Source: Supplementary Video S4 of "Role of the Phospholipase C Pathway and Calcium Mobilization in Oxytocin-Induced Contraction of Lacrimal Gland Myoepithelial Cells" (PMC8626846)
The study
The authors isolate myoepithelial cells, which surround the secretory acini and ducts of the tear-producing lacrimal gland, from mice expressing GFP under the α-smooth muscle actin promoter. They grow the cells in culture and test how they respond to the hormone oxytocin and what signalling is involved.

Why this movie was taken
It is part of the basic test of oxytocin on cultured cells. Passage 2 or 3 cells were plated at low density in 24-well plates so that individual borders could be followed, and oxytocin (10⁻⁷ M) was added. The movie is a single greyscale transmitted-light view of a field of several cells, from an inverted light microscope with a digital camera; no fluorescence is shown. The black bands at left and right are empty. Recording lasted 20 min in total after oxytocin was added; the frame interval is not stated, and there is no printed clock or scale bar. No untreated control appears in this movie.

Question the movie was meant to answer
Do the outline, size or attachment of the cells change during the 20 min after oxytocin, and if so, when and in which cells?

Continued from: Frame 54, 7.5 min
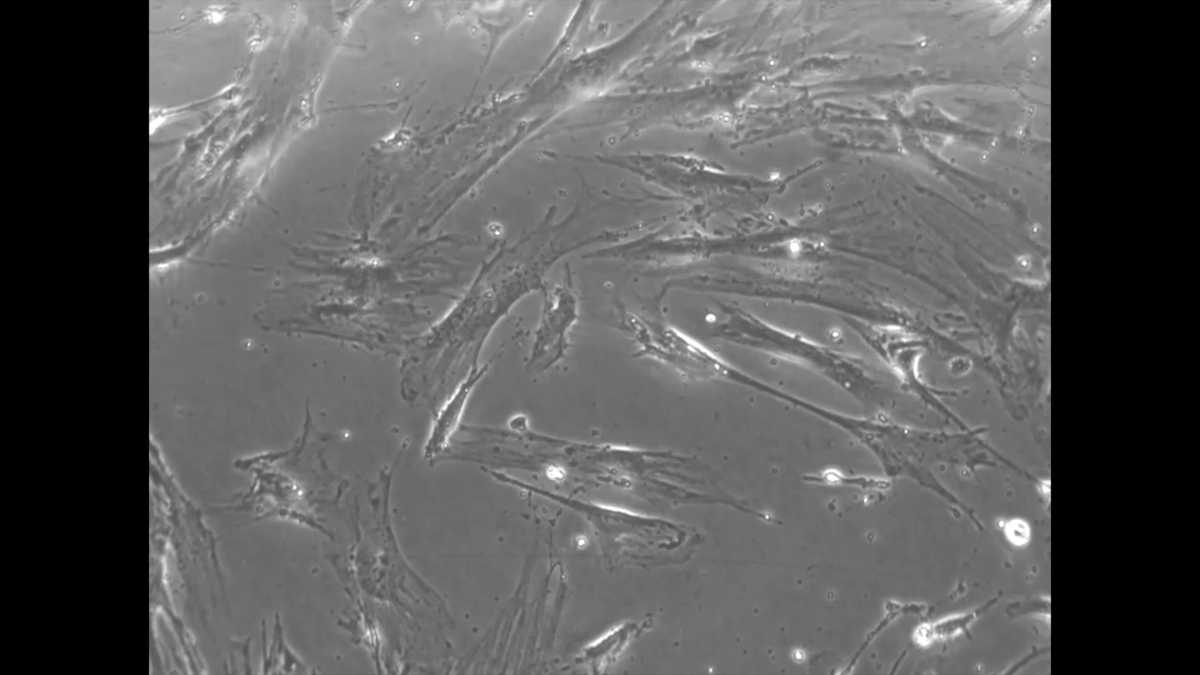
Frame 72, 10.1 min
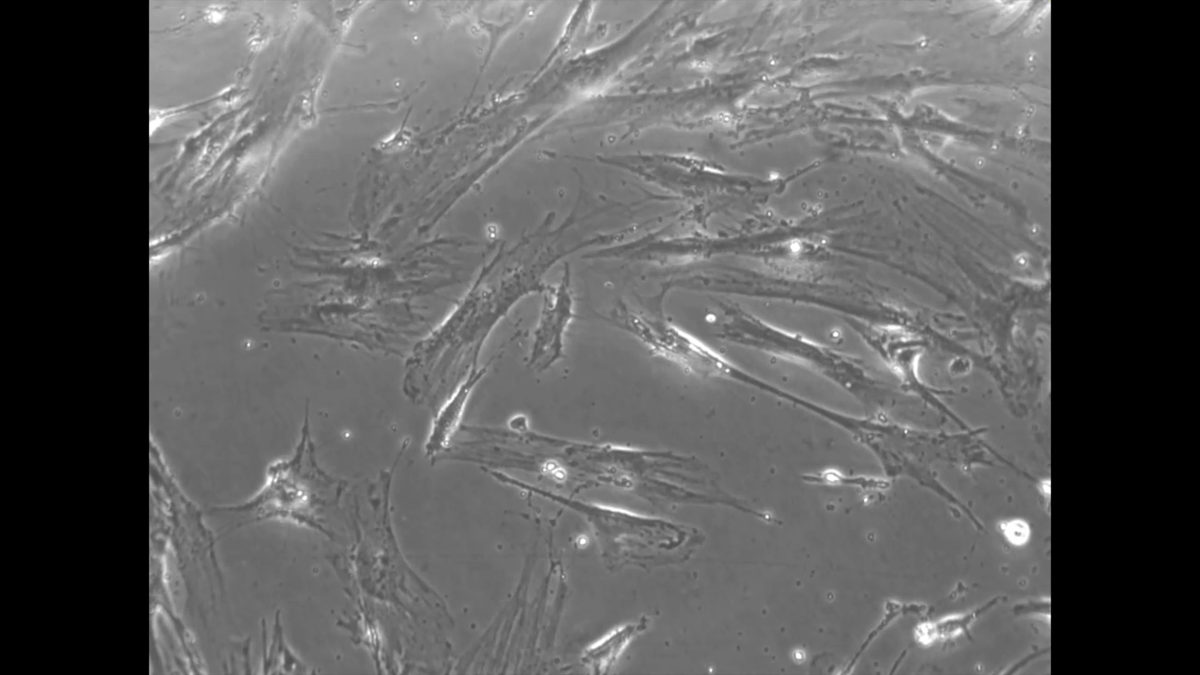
The broad lower-left cell has now clearly contracted. Its outer corner accelerated inward from the creep of earlier minutes, moved fastest between about 7.4 and 8.4 min, then slowed, after travelling more than a third of the way across the cell. The body gathered into a thick, phase-bright mass with arched margins, while the upper tip stayed fixed and a thin process still reaches toward the cell on its left. This fits actomyosin tension pulling a weakly anchored corner free until stronger adhesions took the load. The cell has shortened and thickened, but not detached.

The large cell at the upper left is also drawing in its lower margin. Its long, fine strand faded from about 9.2 min, and short hairs, probably retraction fibres, now fringe the edge. In mid-field, the small cell has narrowed a little more, with no respreading into the gap. The broad spindle to its left has developed a bright, probably thicker margin where it faces the ragged cell. Most spindles keep their tips. Separate cells yielding at different times suggests sustained tension limited by local adhesion, consistent with oxytocin but unproven without a control.

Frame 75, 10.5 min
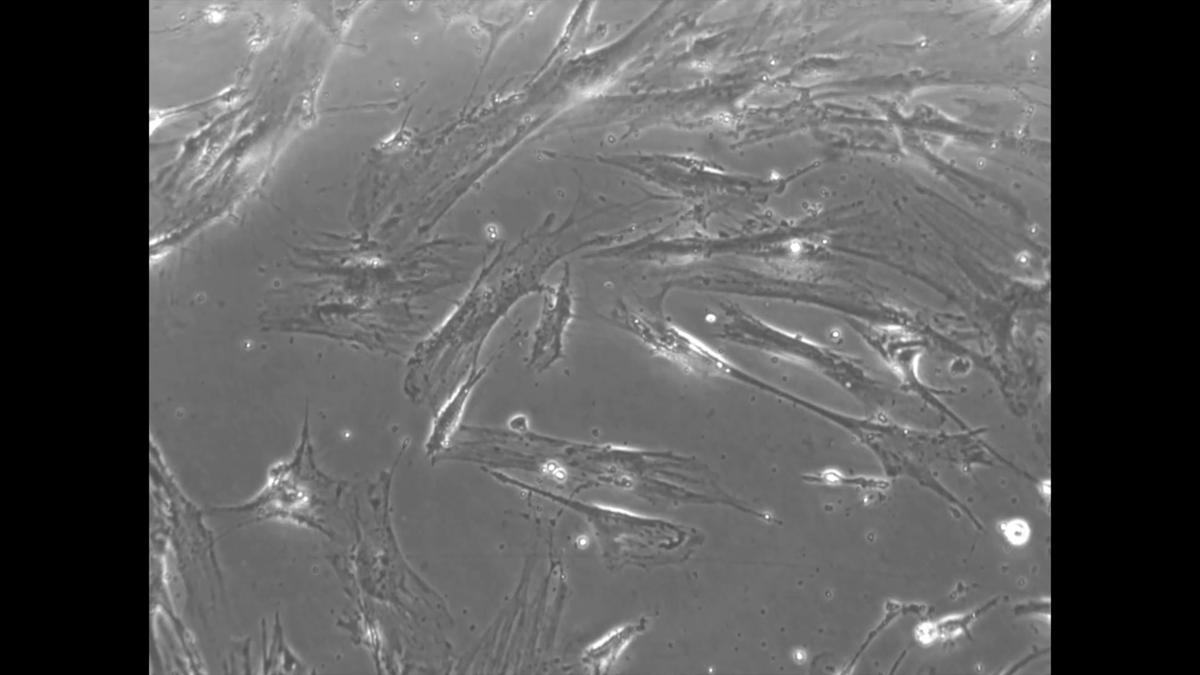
The contracted cells are still shortening slowly; none respreads or detaches over these 26 s or so. In the lower-left cell, the upper tip and the thin process toward its left neighbour hold, but the base of the spike is being drawn down into the body. The spike is therefore a stretched tether under pull rather than a settled anchor. The large upper-left cell's lower margin also moves in slightly, and the lower end of the broad mid-field spindle slides away from the ragged cell. That ragged cell, with parallel strands along its sides, keeps the same outline.

Continued inward creep with arched margins suggests that tension persists, rather than having been spent in the earlier release. Sustained myosin phosphorylation could maintain it, as Rho-kinase inhibition of myosin phosphatase does in smooth muscle, but that is a guess here.

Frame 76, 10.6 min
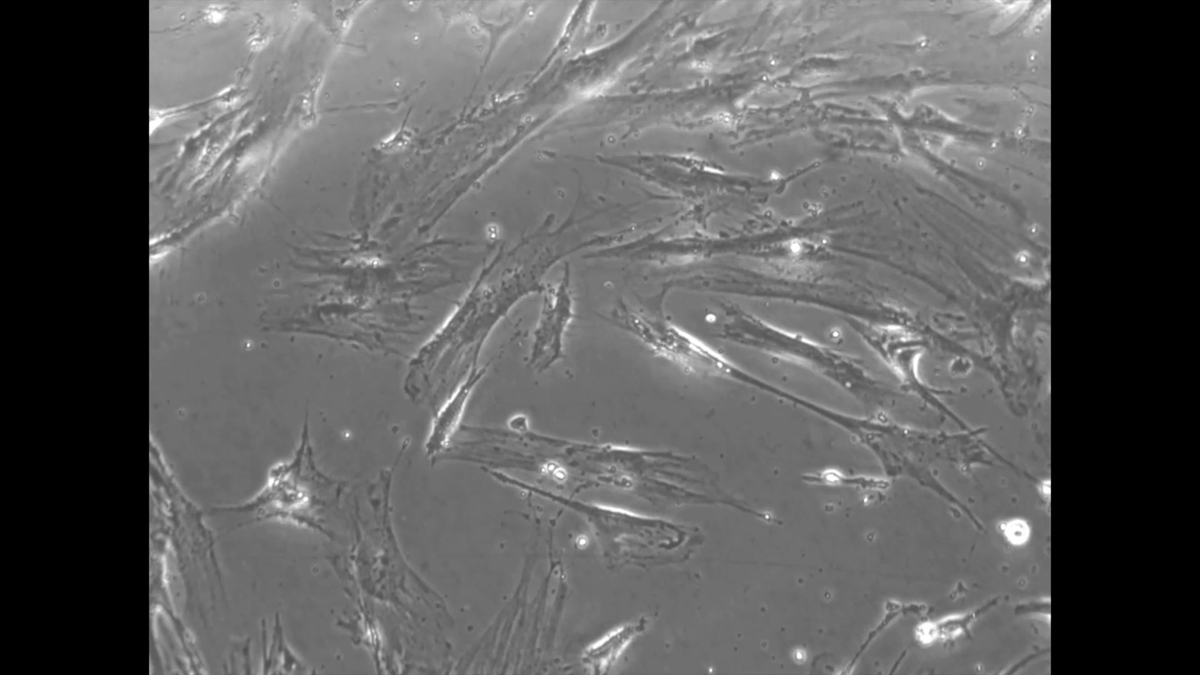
Two cells are moving measurably even over these 9 s or so. The gathered lower-left cell keeps drawing the base of its upper spike downward, while the arch between its two thin processes to the left neighbour remains. The broad mid-field spindle's lower end and outer margin shift away from the ragged cell, as if the last thin contact between them were giving way. The ragged cell does not recoil, so either its own adhesions resist or little force passes through that link. The left neighbour's border is likewise not drawn inward. On its other side, the gathered cell still meets a broad, thin cell whose concave margin and long process are unchanged.

The knobbly, phase-bright edge of the gathered cell could be membrane folded up as the cell shortened, or small blebs. Blebs usually swell and retract within about a minute, so this interval is too short to distinguish them. The cell remains angular and anchored instead of rounding into a ball, which fits contraction better than detachment or death, though it does not show that oxytocin caused it.

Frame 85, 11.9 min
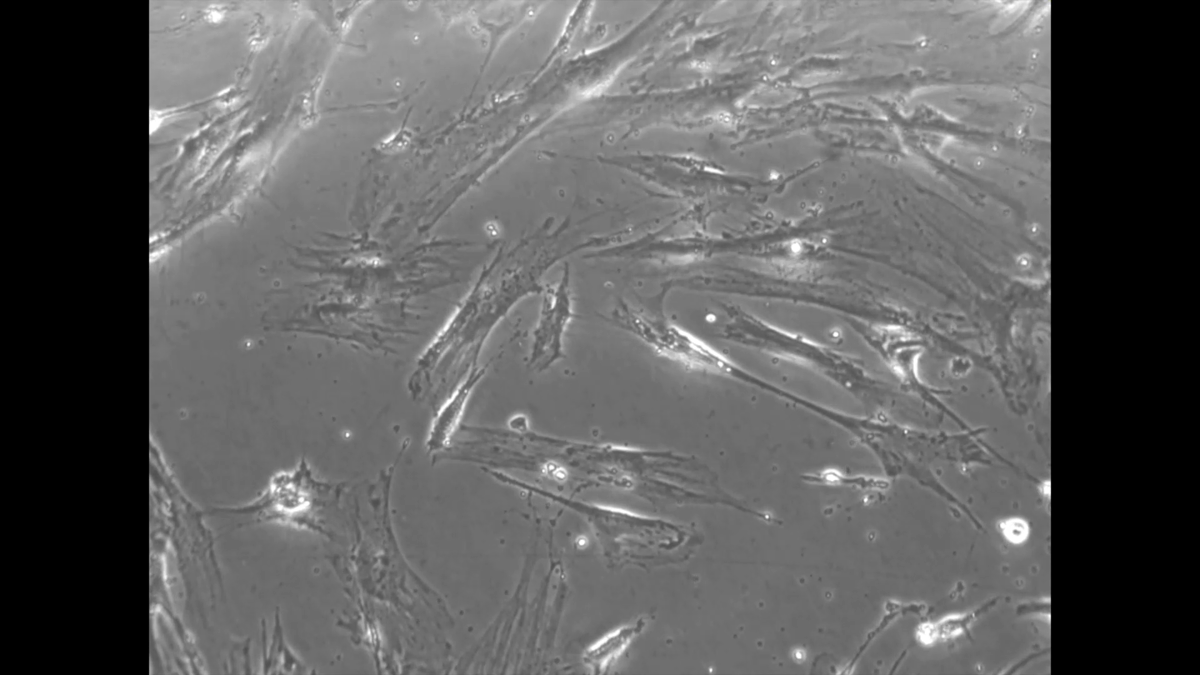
The gathered lower-left myoepithelial cell has lost its upper anchor, so contraction is continuing in steps. After its base had been drawn down for some time, the tall spike let go at about 10.8 min, withdrew over roughly the next minute and is now a short stub. A tip adhesion probably failed under sustained actomyosin tension, letting the process recoil into the body.

The body is now more compact and rounder, with a lumpier, phase-bright rim, probably membrane folded or blebbed as the cell shortened. It is still attached, because the process to its left neighbour stays taut and that neighbour's border has not moved. The rounding makes injury or detachment harder to exclude than at 10.6 min.

A second contact opened in the same interval. The broad mid-field spindle, to the left of the small cell, withdrew its outer margin from the ragged cell and left a strip of bare substrate, while its edge became bright and probably thicker. The ragged cell's strands stayed in place. This spindle did not take part in the earlier broken bridge. The upper-left cell's lower margin also drew in further. Most other spindles hold, so the response remains uneven, and without a control oxytocin's role is unproven.

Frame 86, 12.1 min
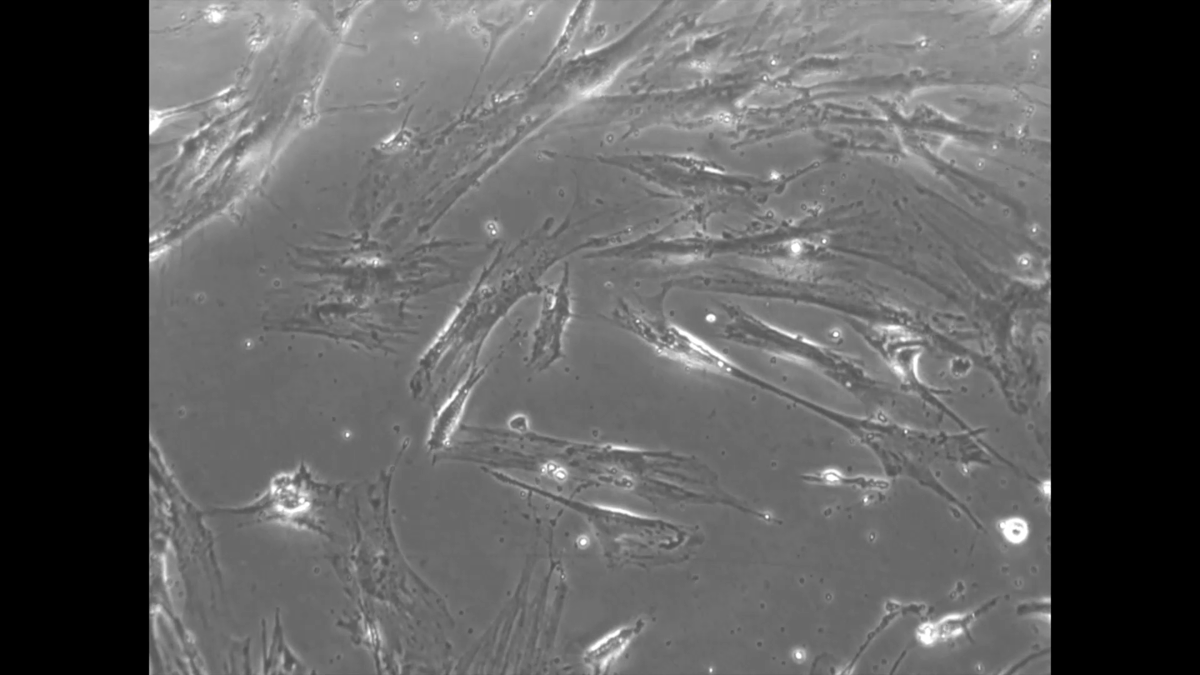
The contraction continues through these 9 s or so. The gathered lower-left cell shifts slightly further away from its lost upper anchor while the process to its left neighbour holds, so the rapid recoil has slowed to a creep rather than ended. The lower end of the broad mid-field spindle also draws in measurably, widening the strip it opened beside the ragged cell. Nothing detaches or respreads. The gathered cell does not suddenly round up, which argues against rapid, progressive detachment, but does not exclude injury.

The ragged cell above it keeps its opposed fans of strands, with bare substrate between many of their tips. These are probably actin-rich bundles or retraction fibres, each ending at its own adhesion. With anchors on both sides, pulls in opposite directions could largely cancel, so this cell could be under high tension without changing its outline. The strands look slightly crisper, but their tips have hardly moved, so this is probably focus. The hairs along the upper-left cell's margin also persist, with no new lamella covering them.

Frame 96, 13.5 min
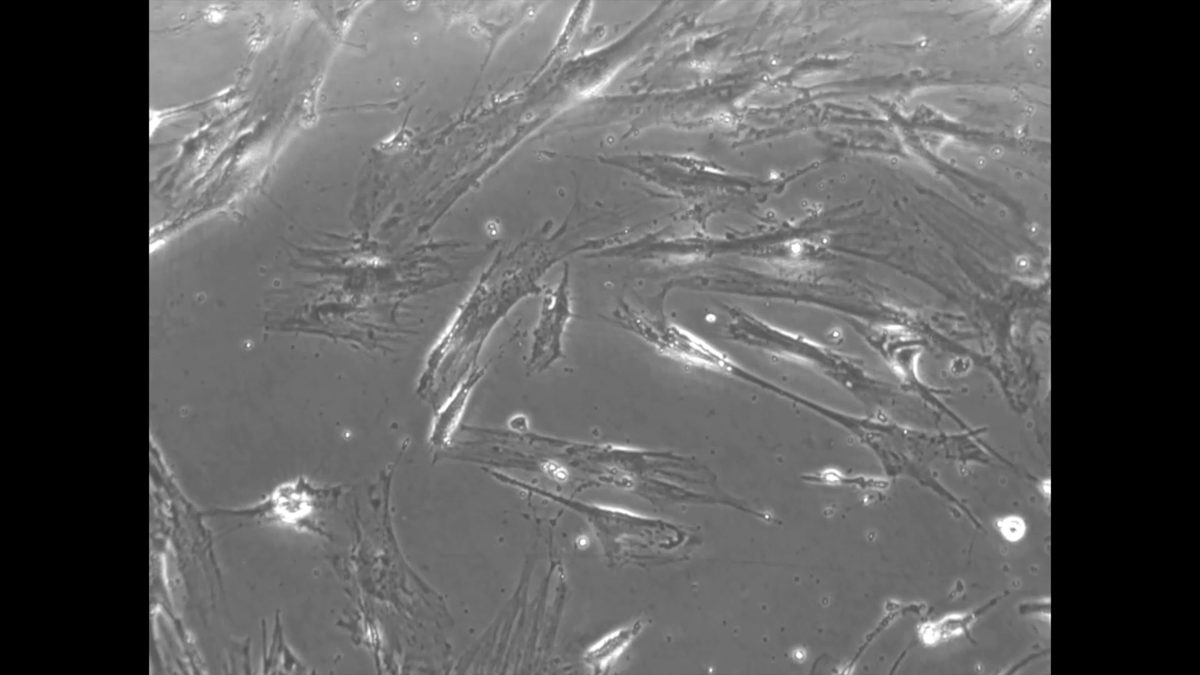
The gathered lower-left myoepithelial cell is still contracting, now by slow rounding. Its upper stub has shrunk further, and the body has drawn into a more compact, brighter and therefore probably thicker mass, sliding away from the lost upper anchor toward the attachments it still has. The process to its left neighbour remains taut and that neighbour's border holds, so the cell is still anchored. Cortical actomyosin tension probably gathers the body as adhesions weaken, although its lumpy, rounded form keeps injury or early detachment possible.

The broad mid-field spindle shows the other clear change. Its outer margin has pulled well in from the ragged cell, and the rounded lobe at its lower end has collapsed into a narrow, dark-tipped edge, so the cell is narrowing as well as losing contact. The large upper-left cell has drawn in its lower margin, and the hairs along it are fewer or shorter, as expected if retraction fibres are withdrawing or breaking.

The ragged cell and most right-hand spindles hold their outlines, and no cell respreads. Tension therefore seems to persist in a subset of cells, past 13 min, with oxytocin's role still untested here.

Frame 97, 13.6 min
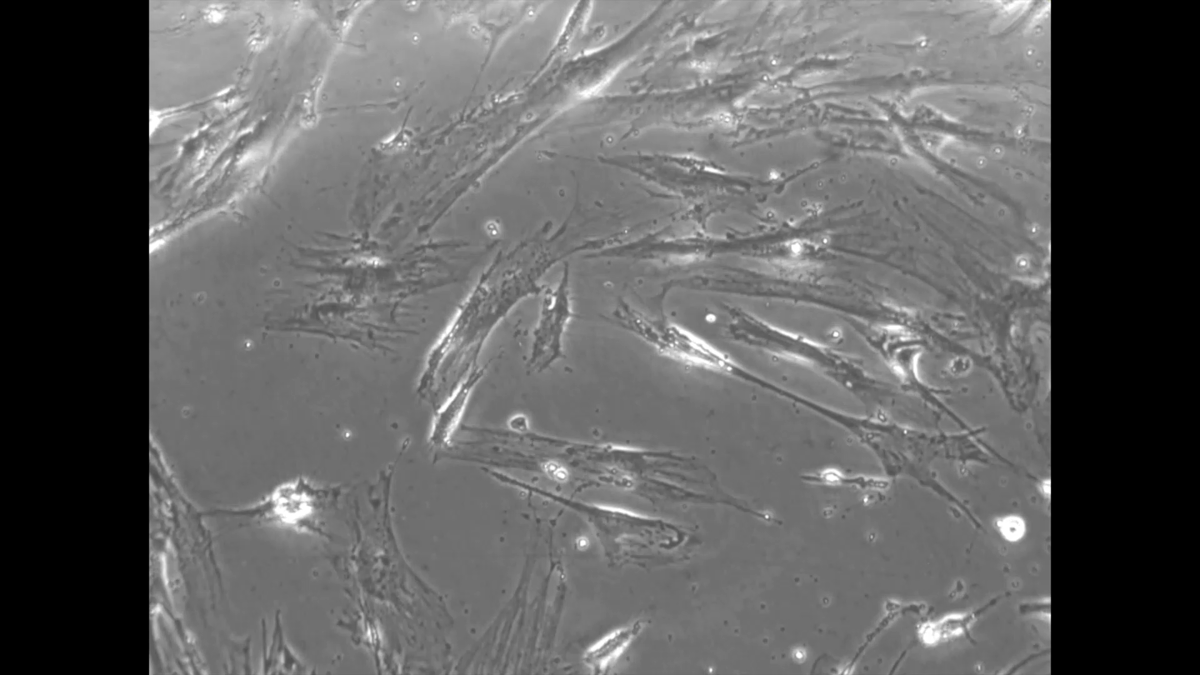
The myoepithelial cells largely hold their shape over these few seconds, with no new release, respreading or detachment. The ragged cell at the left keeps both fans of strands, their tips ending at the same places. The lower margin of the large upper-left cell hardly moves in this time, so its slow retraction barely registers.

The fine strand running from that upper-left margin toward the ragged cell is also unchanged. Its middle was already too faint to follow several minutes earlier and remains so, with a stub at the margin and a speck near the far end, so there is no evidence that it snapped just now. A process this thin would carry little load in any case.

The gathered lower-left cell keeps its rounded body and its process to the left neighbour, with at most a slight continued drift toward its remaining anchors, so those anchors still hold it and rapid detachment is not under way.

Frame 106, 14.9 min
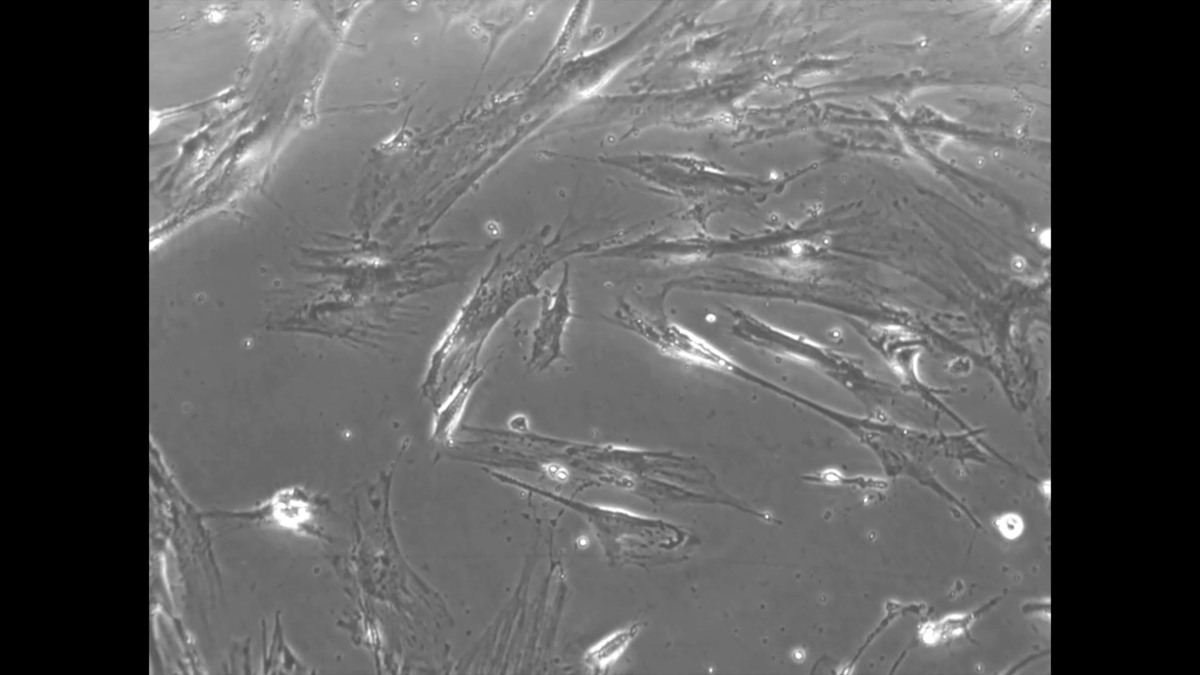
Several anchors are yielding at once over these 80 s, although the steps are small. The ragged cell has begun to give way on its lower flank: by 14.9 min the dark, hooked border there has gone and the strands fanning toward the broad mid-field spindle lie isolated on bare substrate, as retraction fibres would if the thin sheet between them withdrew. Its upper fan holds. The narrow, bright lower end of the mid-field spindle has drawn back from the cell below, leaving fine trails. The gathered lower-left cell is slightly more compact and has pulled in most of the fringe that tied it to its right-hand neighbour, while its process to the left neighbour stays taut.

The right-hand spindles keep their tips, crossings and concave arches. The pale patch and the bright body arriving at the edge there are floating material, not a cellular response.

No cell respreads, so there is no visible recovery by about 15 min. Uneven yielding could reflect different adhesion strength or different hormone responsiveness, and outlines alone cannot distinguish them.

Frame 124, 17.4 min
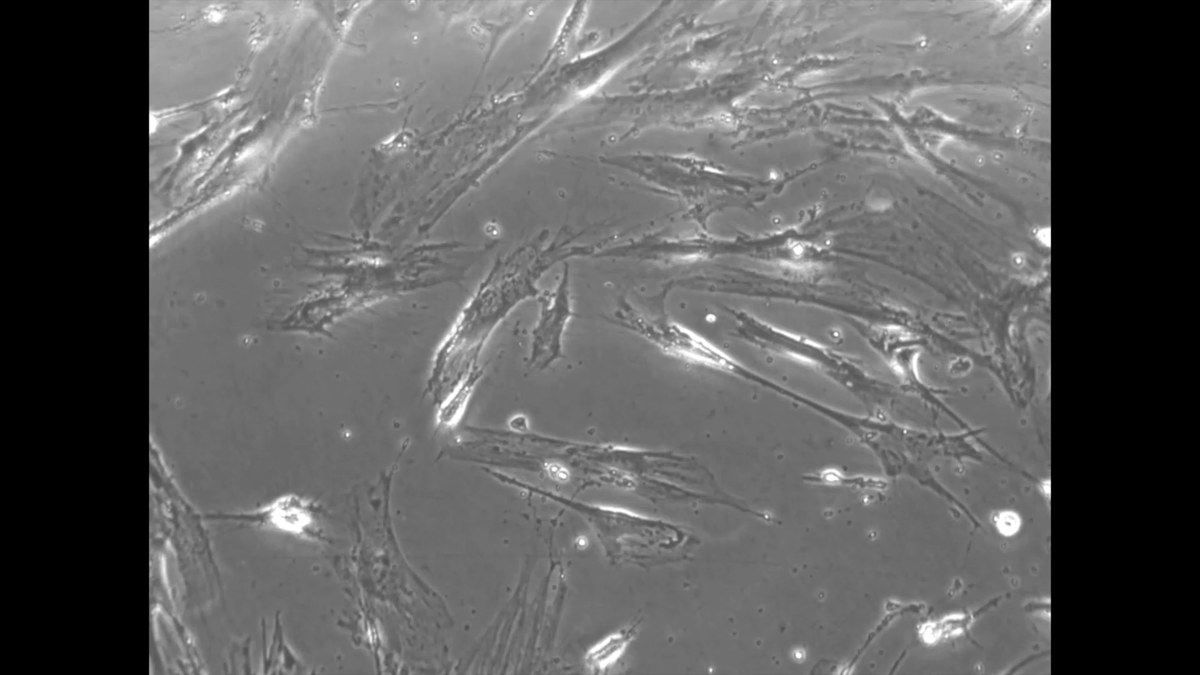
The ragged myoepithelial cell has now clearly contracted on one side, completing the yielding under way at 14.9 min. The sheet between its lower strands pulled back mainly at about 15.3 to 15.7 min, leaving the strands behind as probable retraction fibres that then faded. The margin smoothed into a concave, brighter and probably thicker edge by 17.4 min. Its lower-left tip and most of its upper strands stayed put, so adhesions probably failed along one flank while the rest held. This supports my guess at 12.1 min that opposed anchors were hiding tension in a cell whose outline looked still.

The mid-field spindle keeps drawing in and narrowing its lower end, which is now a bright, rounded tip clear of the cell below. The large upper-left cell's lower margin has straightened and retreated again, leaving small fragments on the substrate. The gathered lower-left cell is a little more compact, but its process to the left neighbour remains taut.

Most right-hand spindles hold and nothing respreads, so tension is still releasing cell by cell past 17 min. That fits sustained myosin activity, but without a control cannot be assigned to oxytocin.

